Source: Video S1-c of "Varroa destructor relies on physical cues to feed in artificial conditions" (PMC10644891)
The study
The authors keep adult females of this eyeless honey bee parasite in artificial feeding chambers and small Parafilm-lined arenas, away from bees, to ask which senses they use around a potential food source.

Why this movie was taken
It accompanies the behavioural observations, as a close view of a female. Females came from sealed brood of Apis mellifera colonies. It is a colour stereomicroscope recording with a single view after a title card; no fluorescent marker is used. The study's feeding solutions were dyed with FCF blue, but whether the blue background here is such a solution is not stated. No treatment, clock, frame interval or scale bar is given for this clip. Many frames are duplicates.

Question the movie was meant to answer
What do the body and legs of the female do during the clip, and does she change position?

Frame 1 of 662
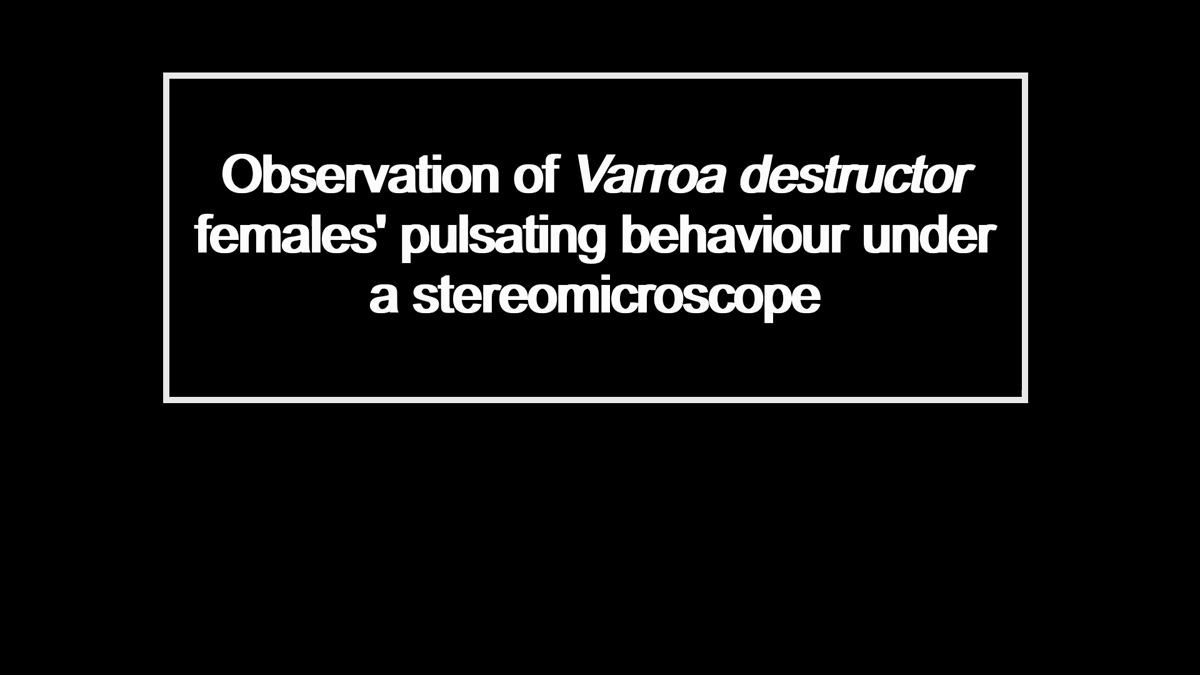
The system is an adult *Varroa destructor* female, a mite that feeds on honey bee fat body and haemolymph. Her wide, flattened body lets her slip between the bee's abdominal plates. Stiff dorsal and ventral shields are joined by flexible membrane, so muscles pulling between them can change the body's shape and shift the fluid inside. In mites generally, that fluid pressure also helps extend the legs, while muscles flex them. She walks mainly on the rear three pairs, gripping with soft pads at the tips. The forelegs are often raised like antennae, because their tips carry a sensory pit organ for odours. Having no eyes, she depends on smell, taste and touch, with palps and piercing mouthparts at the front.

The clip asks what her body and legs do away from a bee, and whether she moves from her place. The title card names a "pulsating behaviour", but not which part pulses or why. Shield-to-shield muscle contractions, gut movements, a sucking pharynx or rocking on the legs could each produce a rhythm; where it appears, and whether the legs move with it, should help separate them.

No mite is visible yet, so her posture, activity and condition are unknown, and pulsation is so far only the authors' description.

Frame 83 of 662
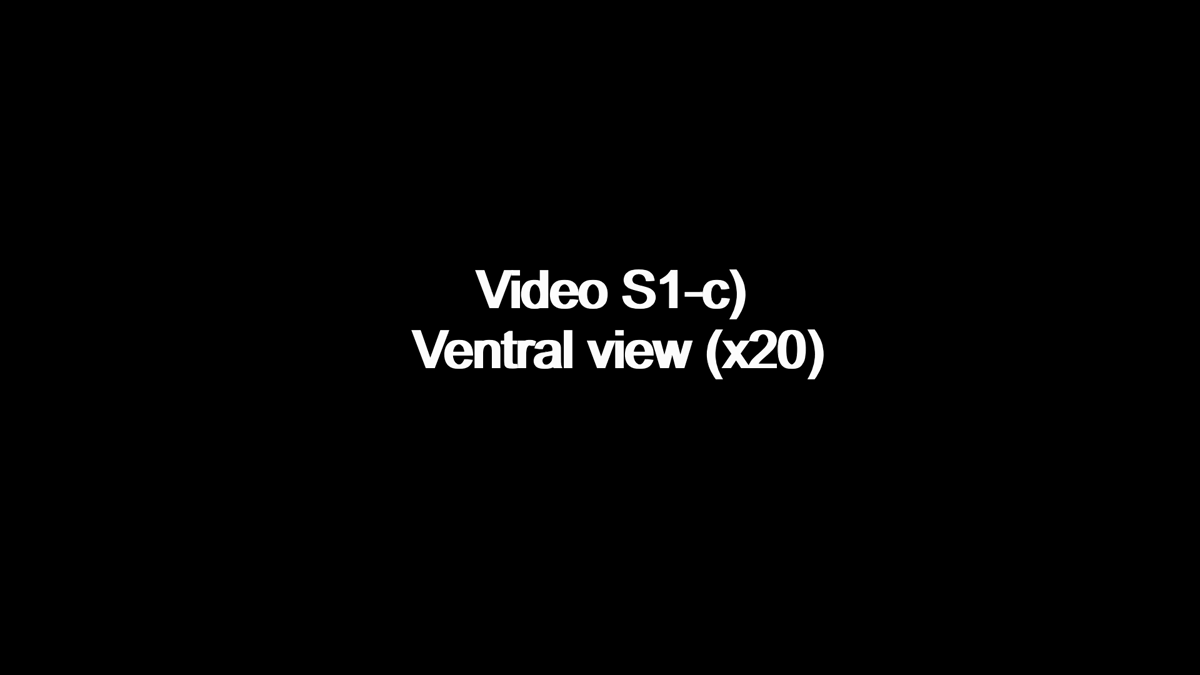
The female has still not appeared, so her body and legs have shown nothing yet. The second card does settle which clip this is: S1-c, the ventral view at ×20.

That view exposes the parts most useful for locating a pulse. In *Varroa* females the underside carries the mouthparts, the bases of all eight legs, and several separate ventral shields joined by soft membrane. If muscles draw the shields together, the membrane between them should fold and spread while the leg bases stay put. Sucking would more likely show around the mouthparts, and rocking would carry the whole body over planted feet.

Her footing will also matter. A mite seen from below is either gripping a clear surface or lying on her back. On her back, leg strokes would probably be attempts to right herself or catch hold of something, rather than walking.

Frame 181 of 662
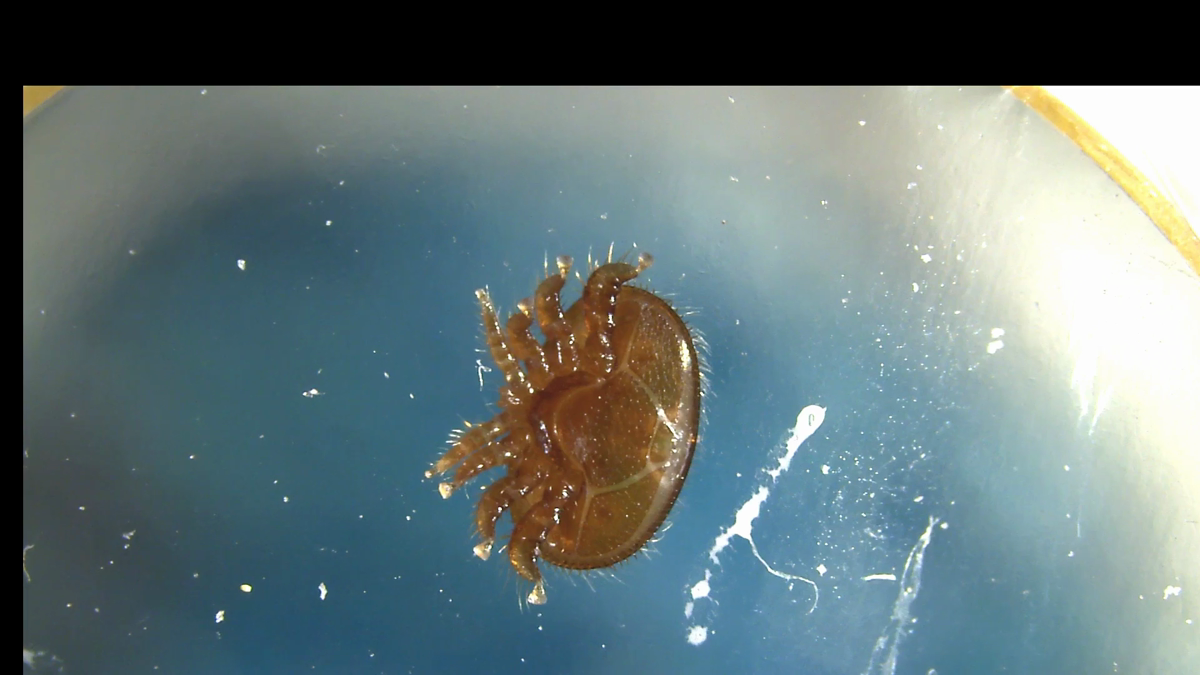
The female is now in view with her underside exposed and her legs held out around the front, but this first view of her cannot yet show whether she is pulsating, stepping or staying put. All eight legs are bent, four on each side, and the pale swellings at several tips are the soft pads she grips with. The slimmer foremost pair reaches ahead of the body, where its odour-sensing tips would sample the surroundings.

Behind the leg bases, hard ventral shields cover the wide body, and pale seams of flexible membrane separate the central shield from the side shields and the small anal shield at the rear. Those seams are where shield muscles could produce visible flexing, so their width is worth following. Several walking-leg pads are spread into pale fans, as sharp as the debris around them, so she may be gripping a clear film seen from its other side. Lying on her back remains possible until a movement shows whether the pads carry load.

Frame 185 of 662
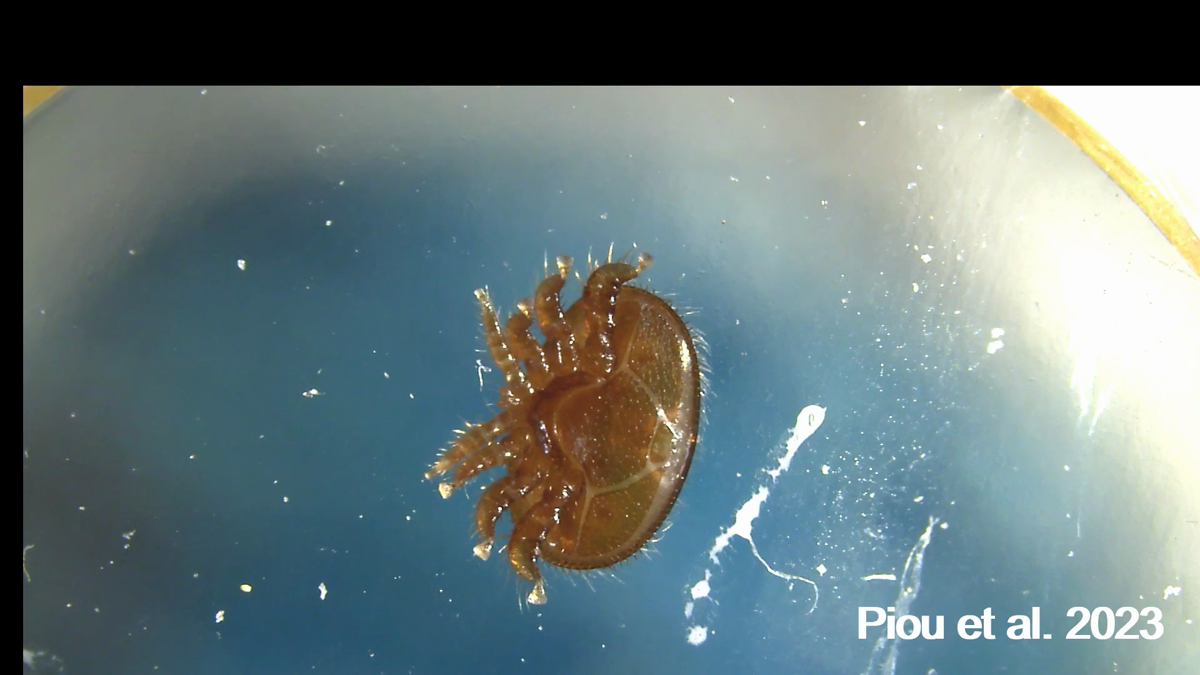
The female holds still over this very short interval: her eight legs keep the same bends, their pads stay in the same places, and her body has not shifted relative to the fixed specks around her. The pale membrane seams around the central and anal shields also keep their width, so no shield flexing is visible yet.

This says little about her condition. Only four frames have passed and many in this file are duplicates, so a pause between strokes, a pulse slower than this interval or true immobility would all look the same. Her legs are bent but held away from the body, which could reflect active muscle tone balanced against fluid pressure, though posture alone cannot show that she is alive. Her unchanged position does not settle whether she is gripping a clear film or lying on her back.

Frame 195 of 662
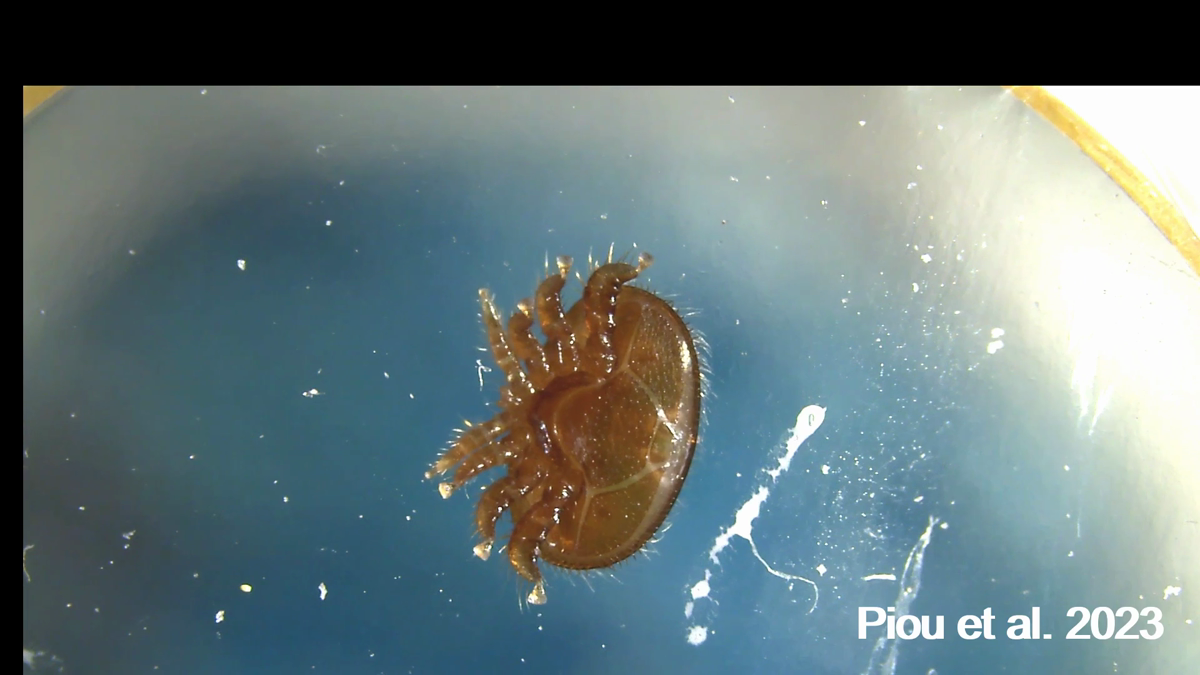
The female still holds her posture over this short interval, with no stroke, step or pulse. Her shields ease round by only about a third of a degree, too little to show as a change of stance, and her walking-leg pads hold their places. Such a slow drift could be the tail of an earlier movement, but its start is not in view.

One foreleg tip looks softer and duller in the last frame. Fine detail also drops at that moment in the shields, a planted pad and some of the surrounding debris, so this softening says nothing about a twitch of the leg. In *Varroa* these tips carry the odour-sensing pit, but nothing here shows her sampling the air.

The membrane seams keep their width. Her stillness remains compatible with a pause between movements, and it does not yet show that she is alive.

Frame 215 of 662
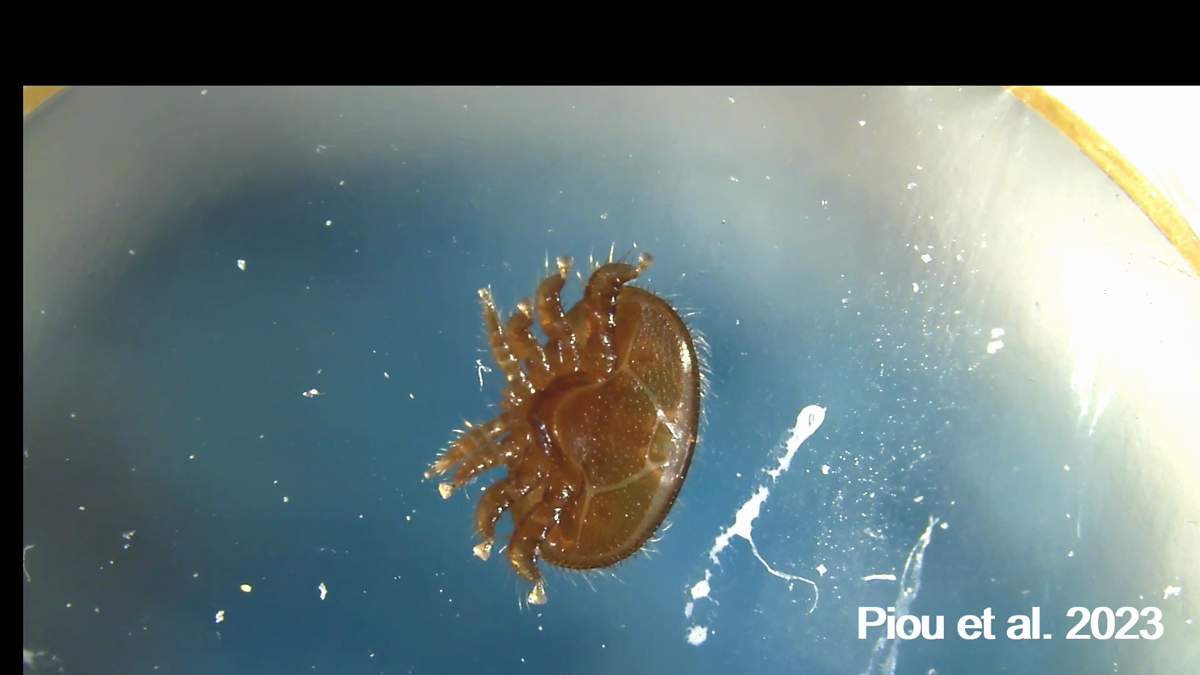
The female keeps her posture and her place through nearly all of this interval, with no clear stroke or step. Her shields finish their slow ease by about a third of a degree within the first few frames and then stay fixed. Only in the last frame do they turn back by about half a degree, which could be the very start of a movement.

The walking legs keep their bends, their pads hold the same places relative to the fixed specks, and the seams around the central and anal shields do not widen or fold. Both forelegs stay beside their second legs, the first tip shifting by no more than a hundredth or so of her body length.

This gives no support yet for rocking on the legs or for large shield contractions. A rhythm with long pauses would look just like this between beats, so she may be resting between bouts of activity, but that remains a guess.

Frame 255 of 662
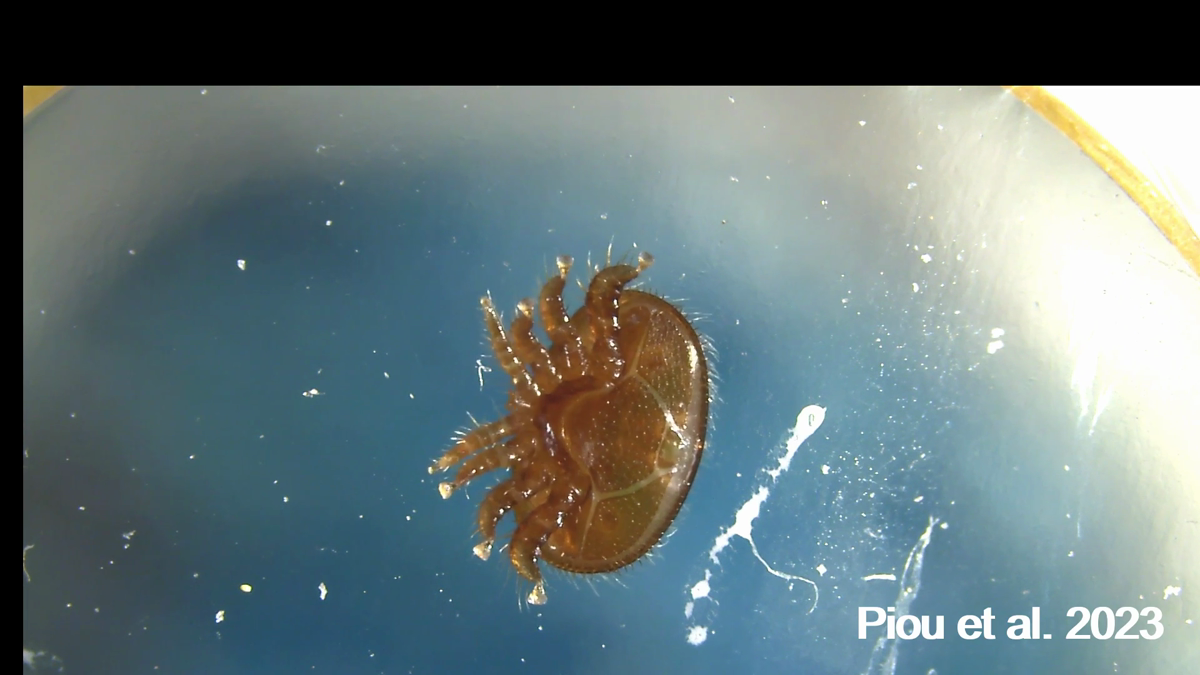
The female is alive and gripping: twice in this interval she jolts her whole body over planted feet. The first jolt comes at once and is small, under two hundredths of her body length toward the rear. One foreleg sweeps with it, forward and toward the midline, by about a fifth of her body length, reaching its limit just after the body does. Both then ease back over about 10–20 frames.

After a pause comes a larger jolt, nearly a twentieth of her body length rearward and sideways. This time the first foreleg is merely carried along, while the opposite one flicks briefly toward the midline just before the body reaches its limit.

The walking-leg pads keep their places against the fixed specks, so the joints between must be flexing or extending. Pads that hold against this push are probably stuck to a clear film. The shields move as one plate with no lasting change in spacing, which favours leg-driven rocking over shield contraction. A sudden start with a slow return suggests an abrupt muscle contraction followed by relaxation. Two jolts are not yet a rhythm, and she has not stepped.

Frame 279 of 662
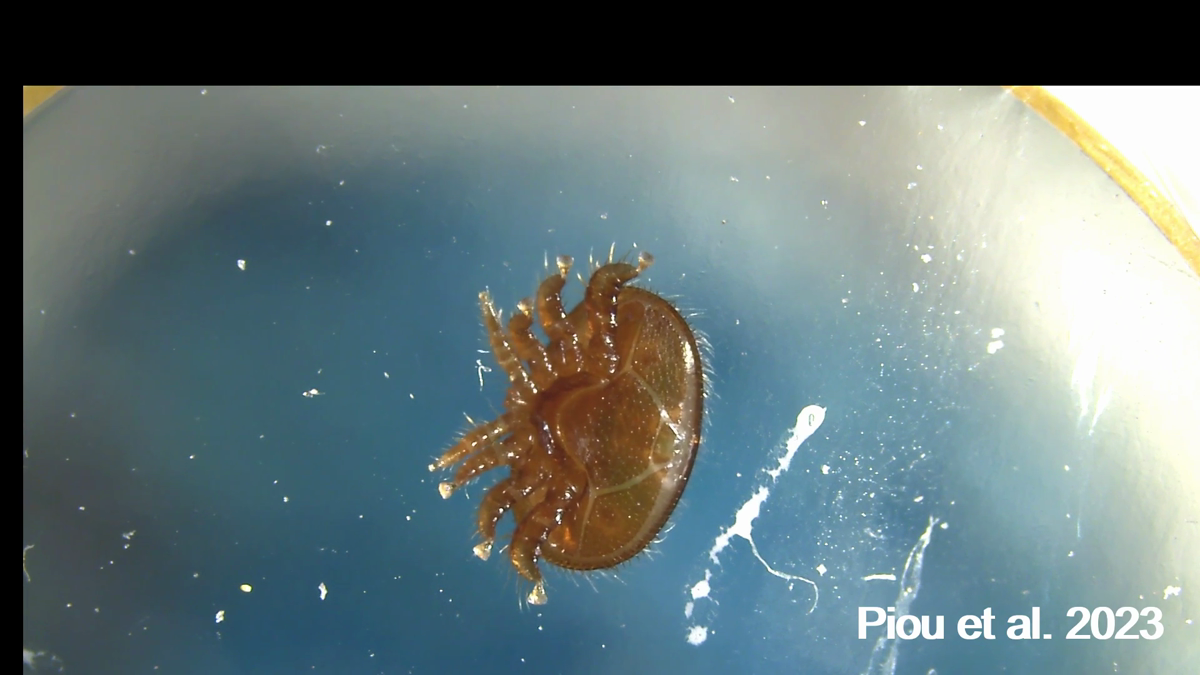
The female eases back toward her head end after the larger jolt, quickly at first and then ever more slowly. About half of the shift is undone within a few frames and roughly two thirds within about ten; a small rearward offset remains. Her walking-leg pads keep their places against the fixed specks, so she has moved out and back without stepping.

A decelerating return is what relaxing leg muscles, together with springy joints and internal fluid, would probably give; a second active pull would more likely be abrupt. The central shield, seam junctions and rear margin return together, so the body slides as one piece and no seam visibly folds.

In the last frame the shields start to move again, rearward and toward the side opposite to the previous jolt, with a turn of about half a degree. That is probably the onset of a third jolt. Out-and-back pulses are therefore recurring, although their size and direction vary. What they do for her remains unknown.

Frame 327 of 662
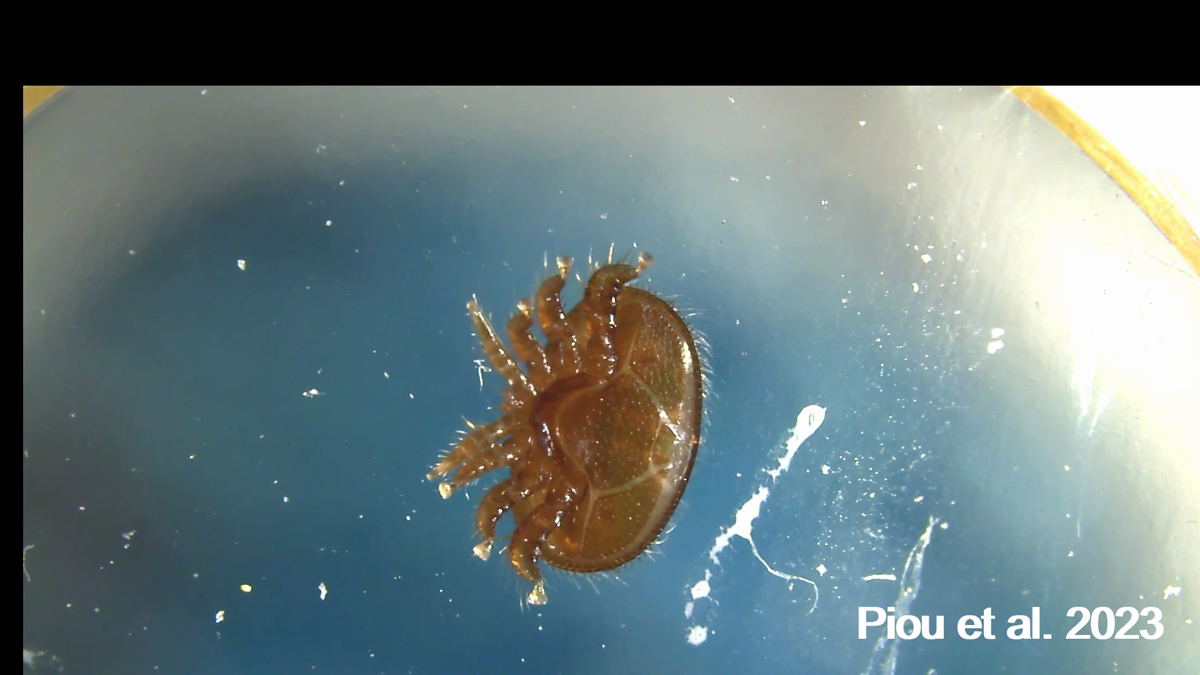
The female completes a third small jolt and repositions a foreleg with it. Her shields reach their limit almost at once, having shifted less than two hundredths of her body length and turned by about a degree, opposite in side to the larger jolt. They return within a few frames. The same foreleg that swept in the first jolt swings toward the head end, peaks just after the body, then eases only about halfway back and holds there until nearly the end.

A displacement that is held probably reflects sustained muscle tone, so the leg does not simply rebound with the body. The opposite foreleg's bristles come to stand out along its front edge, as if it had rolled. Because these tips carry the odour-sensing pits, a change in sampling position is possible, but no stimulus or response shows that she is searching.

The walking-leg pads keep their places. In the last frame the shields turn by about a degree and shift slightly rearward, so another jolt is beginning after a long quiet phase.

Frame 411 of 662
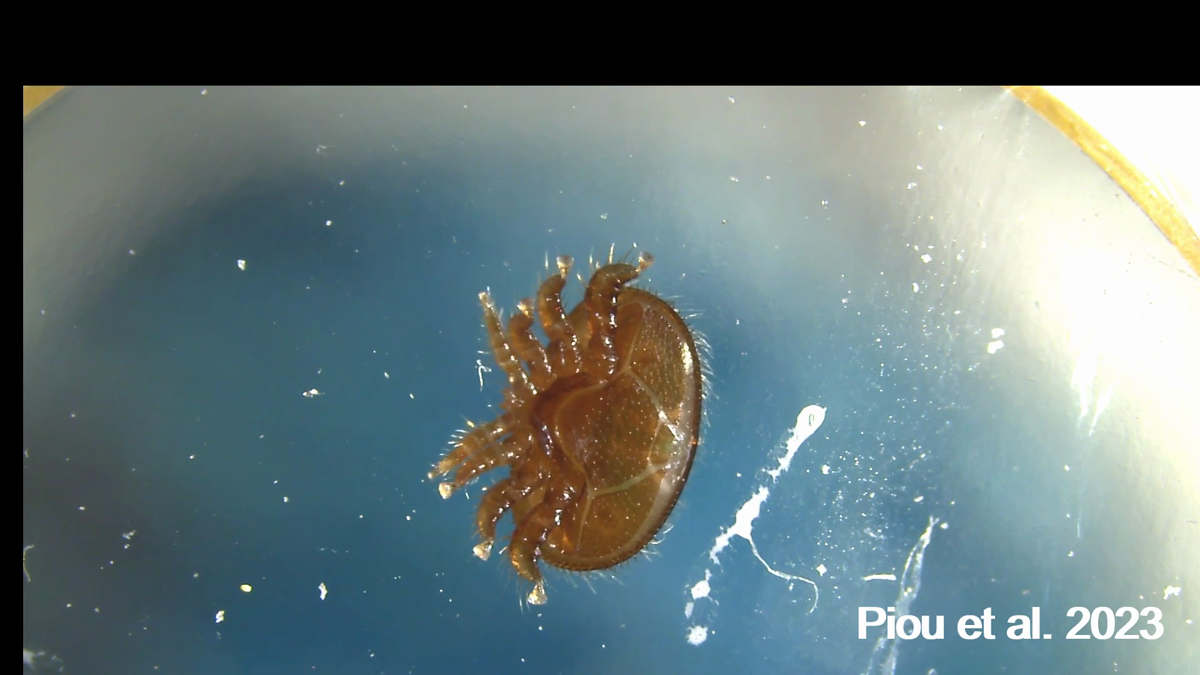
The female finishes one small jolt and makes another, much larger one, still without stepping. The small one returns within a few frames, and the foreleg that had been held forward swings back toward its second leg and stays there. After a quiet phase her whole body suddenly shifts rearward and sideways by about a twenty-fifth of its length. The same foreleg swings toward the head end with it, reaching its limit slightly after the body, and both then ease back over about twenty frames.

The leg looks slimmer and straighter when forward, and shorter and thicker when back, so it is probably bending or rolling as well as swinging. That the leg and body start together and recover together suggests a common motor burst or a shared change in fluid pressure, though neither is visible here. The small jolt brought no forward stroke, so the link is not fixed.

The opposite foreleg's bristles change their stance, probably through small rolls. All six walking-leg pads stay put and the shields move as one plate, which again favours leg-driven rocking. Sampling of the air is plausible but untested.

